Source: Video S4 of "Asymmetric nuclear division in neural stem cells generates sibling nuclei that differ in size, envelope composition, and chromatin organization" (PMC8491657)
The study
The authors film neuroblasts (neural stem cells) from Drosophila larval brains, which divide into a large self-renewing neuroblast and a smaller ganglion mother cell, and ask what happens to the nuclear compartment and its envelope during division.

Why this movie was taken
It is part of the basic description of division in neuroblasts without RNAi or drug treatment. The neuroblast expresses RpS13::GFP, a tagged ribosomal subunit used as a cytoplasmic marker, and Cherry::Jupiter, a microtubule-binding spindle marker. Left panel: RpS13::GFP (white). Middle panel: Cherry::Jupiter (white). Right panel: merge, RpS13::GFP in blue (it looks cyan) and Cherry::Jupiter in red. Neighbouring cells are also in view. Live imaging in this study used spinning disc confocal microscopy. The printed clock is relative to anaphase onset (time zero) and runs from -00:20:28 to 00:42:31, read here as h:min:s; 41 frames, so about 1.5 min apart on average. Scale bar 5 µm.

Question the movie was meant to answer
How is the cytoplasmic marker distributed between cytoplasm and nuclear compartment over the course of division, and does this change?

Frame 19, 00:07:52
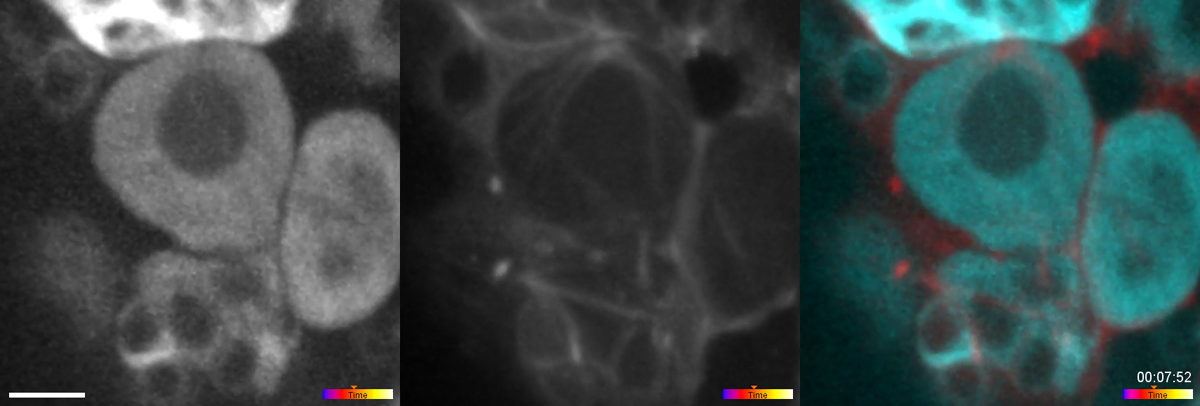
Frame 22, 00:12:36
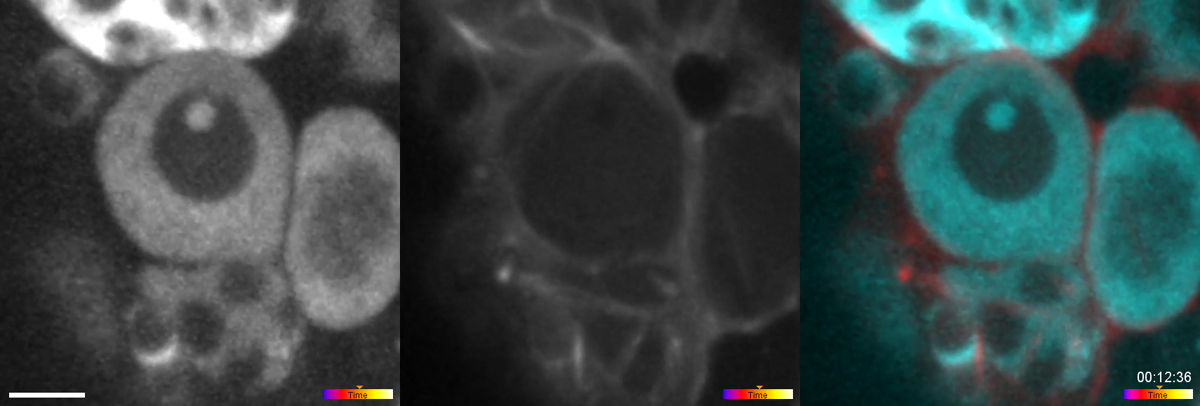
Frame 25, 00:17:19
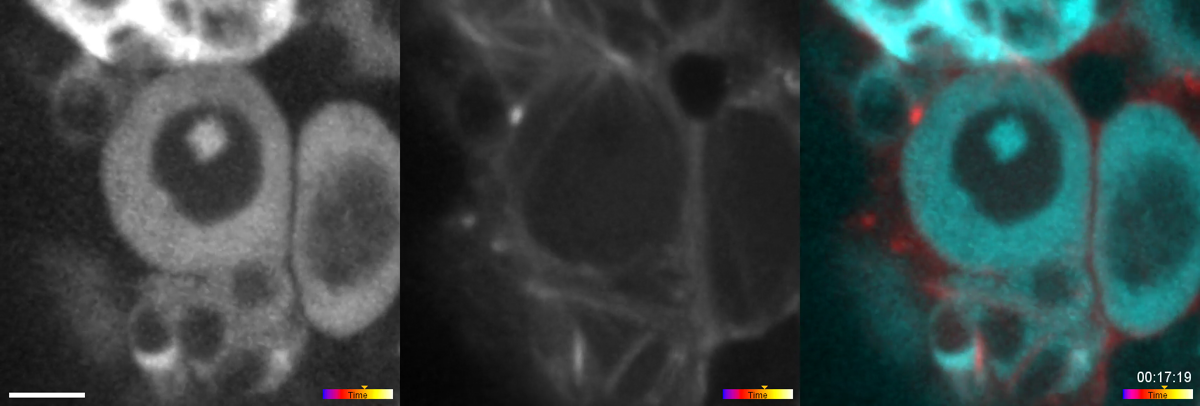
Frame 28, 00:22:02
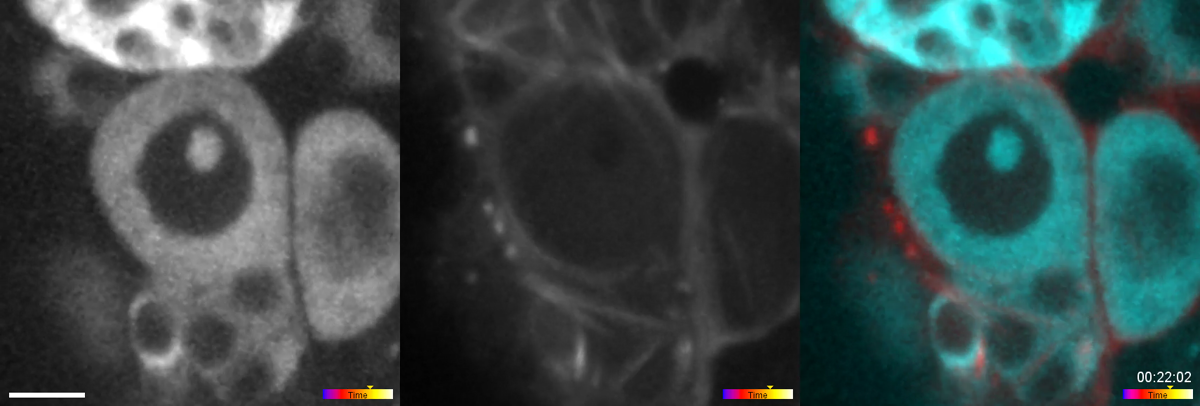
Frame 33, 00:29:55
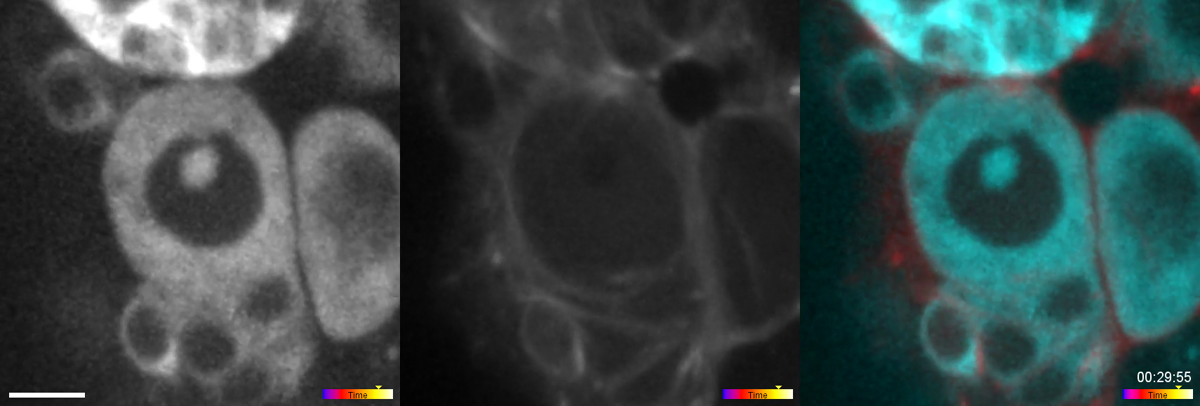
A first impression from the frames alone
Sibling nuclei separate in size during a short burst of growth in only one daughter. Seen: the neuroblast's ribosome-poor compartment grows from about 3.8 to 6.2 µm between 4:43 and 7:52, then slowly to about 7.5 µm. The probable sibling's stays at 2 to 3 µm. Inference: most of the divergence arises in minutes around closure, so one daughter may receive more envelope membrane, import capacity or cytoplasm. Cell size alone could also account for it.

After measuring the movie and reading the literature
Stem cell nucleus outgrows its sister after division
After a fly neural stem cell divides, its own nucleus swells to nearly twice its diameter, mostly within minutes, while its small sister's nucleus grows little, which is a main result already reported and explained by the paper this movie comes from.

First, what is not tested: this movie labels no membrane and perturbs nothing, one plane is imaged, and my attempt to measure cell size failed. The cause therefore rests on the source paper.

What is seen: when the neuroblast divides, its nucleus, the ribosome-poor area, swells while its sister's grows little. The neuroblast nucleus measures 4.13 µm at 4:43, 6.35 µm at 7:52, and 7.49 ± 0.05 µm at plateau; the sister goes from about 2.6 to 2.9 µm. The neck and midbody identify the sister, whose dark nucleus appears at frame 17 beside older nuclei already present. The same holds in all 3 divisions where I measured both nuclei: CD8 neuroblast 3.1 to 6.3 µm, lamin 3.9 to 7.0 µm or more.

Three measurements narrow the first reader's wording. Sister nuclei are not static: 2.4 to 3.0 µm in CD8 and 2.5 to 3.3 µm in lamin, and the paper's own Fig 5B shows an early rise. The three minutes to 7:52 hold two thirds of the diameter gain but only 53% of the volume gain. The late volume ratios I obtain, about 9 to 17, are well below the paper's mean of 37. The earliest diameter is also uncertain, 3.4-4.9 µm, because ribosomes are barely excluded then; membrane and lamin outlines show the expansion is nevertheless real.

The interpretation, that one daughter receives more envelope membrane, is what the authors propose and tested. Fig 5A,B report neuroblast nuclei growing from about 3.9 to 7.7 µm with GMC nuclei near 2.3 µm. A membrane reservoir about 20 times larger in the neuroblast is depleted during growth; delaying cytokinesis lets the GMC nucleus grow until the furrow narrows; Latrunculin makes both nuclei grow alike. Cell size alone is rejected there because unequal nuclei can persist in one cytoplasm. Unequal import is not cleanly excluded: nucleoporin intensity is about twofold higher in neuroblast nuclei.

So the observation is real and is a headline finding of the source paper; nothing in it is new. One loose end remains: the paper ends growth at 480 s, yet here and in the lamin movie it continues slowly. With two cells and single planes I treat this as variation, not discovery. A 3D time course in several cells, with import slowed after 8 min, would settle it.

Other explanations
Cell or cytoplasm volume alone: for, the two cells differ greatly in size; against, large and small nuclei can coexist in one binucleate cytoplasm, and the authors reject it. In Fig 4E-F (Galphai) cell and nuclear asymmetry also come apart at sealing, though that concerns sealing, not growth. My own cell-outline test failed: contours cut into the cytoplasm, so I have no cell-volume measurement. About 10% as sole cause.
Unequal import capacity: for, Nup58 and Nup107 intensity is about twofold higher in neuroblast nuclei; against, ConA and Latrunculin results fit a furrow-limited supply; not separately tested in the passages read. Likely a contributor, about 12% as main cause.
Late recovery of RpS13 exclusion mimicking expansion: for, contrast is low at frames 15-18; against, threshold ranges at frames 17 and 19 do not overlap, and membrane and lamin outlines grow too. About 1%.
Wrong sibling or focus: about 2% for the qualitative result.

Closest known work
PMC8491657 (opened): same cell type, same observation, very similar diameters and a tested mechanism; differs only in that size is plotted from other cells than this RpS13 one and growth is said to end at 480 s. Nothing of the main claim is left as new. PMC4554919 (abstract opening only): asymmetric ER partitioning in fly neuroblasts; related to the reservoir. PMC5680339 (abstract only): how sibling cell size is set; the part seen does not treat nuclei. PMC4728079 (abstract only): membrane-limited envelope expansion in fission yeasts. The sea urchin and Xenopus work cited by the source paper was not opened.

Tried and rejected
First contour pass tracked an older GMC nucleus and clipped the neuroblast nucleus; redone in a check. NLS contours leaked at frames 55-65, so its early numbers are unused. Lamin sister contours leaked at frames 24-25, and the cell-outline test failed. The last lamin neuroblast point (7.61 µm) may include a focus or shape change. CD8 frame times are interpolated from printed clocks; lamin times assume 77 s per frame. My first draft called the sister unchanged; measuring it in two more movies showed a modest rise, and the title was narrowed. Two literature searches on two-phase and membrane-limited growth gave no closer paper.

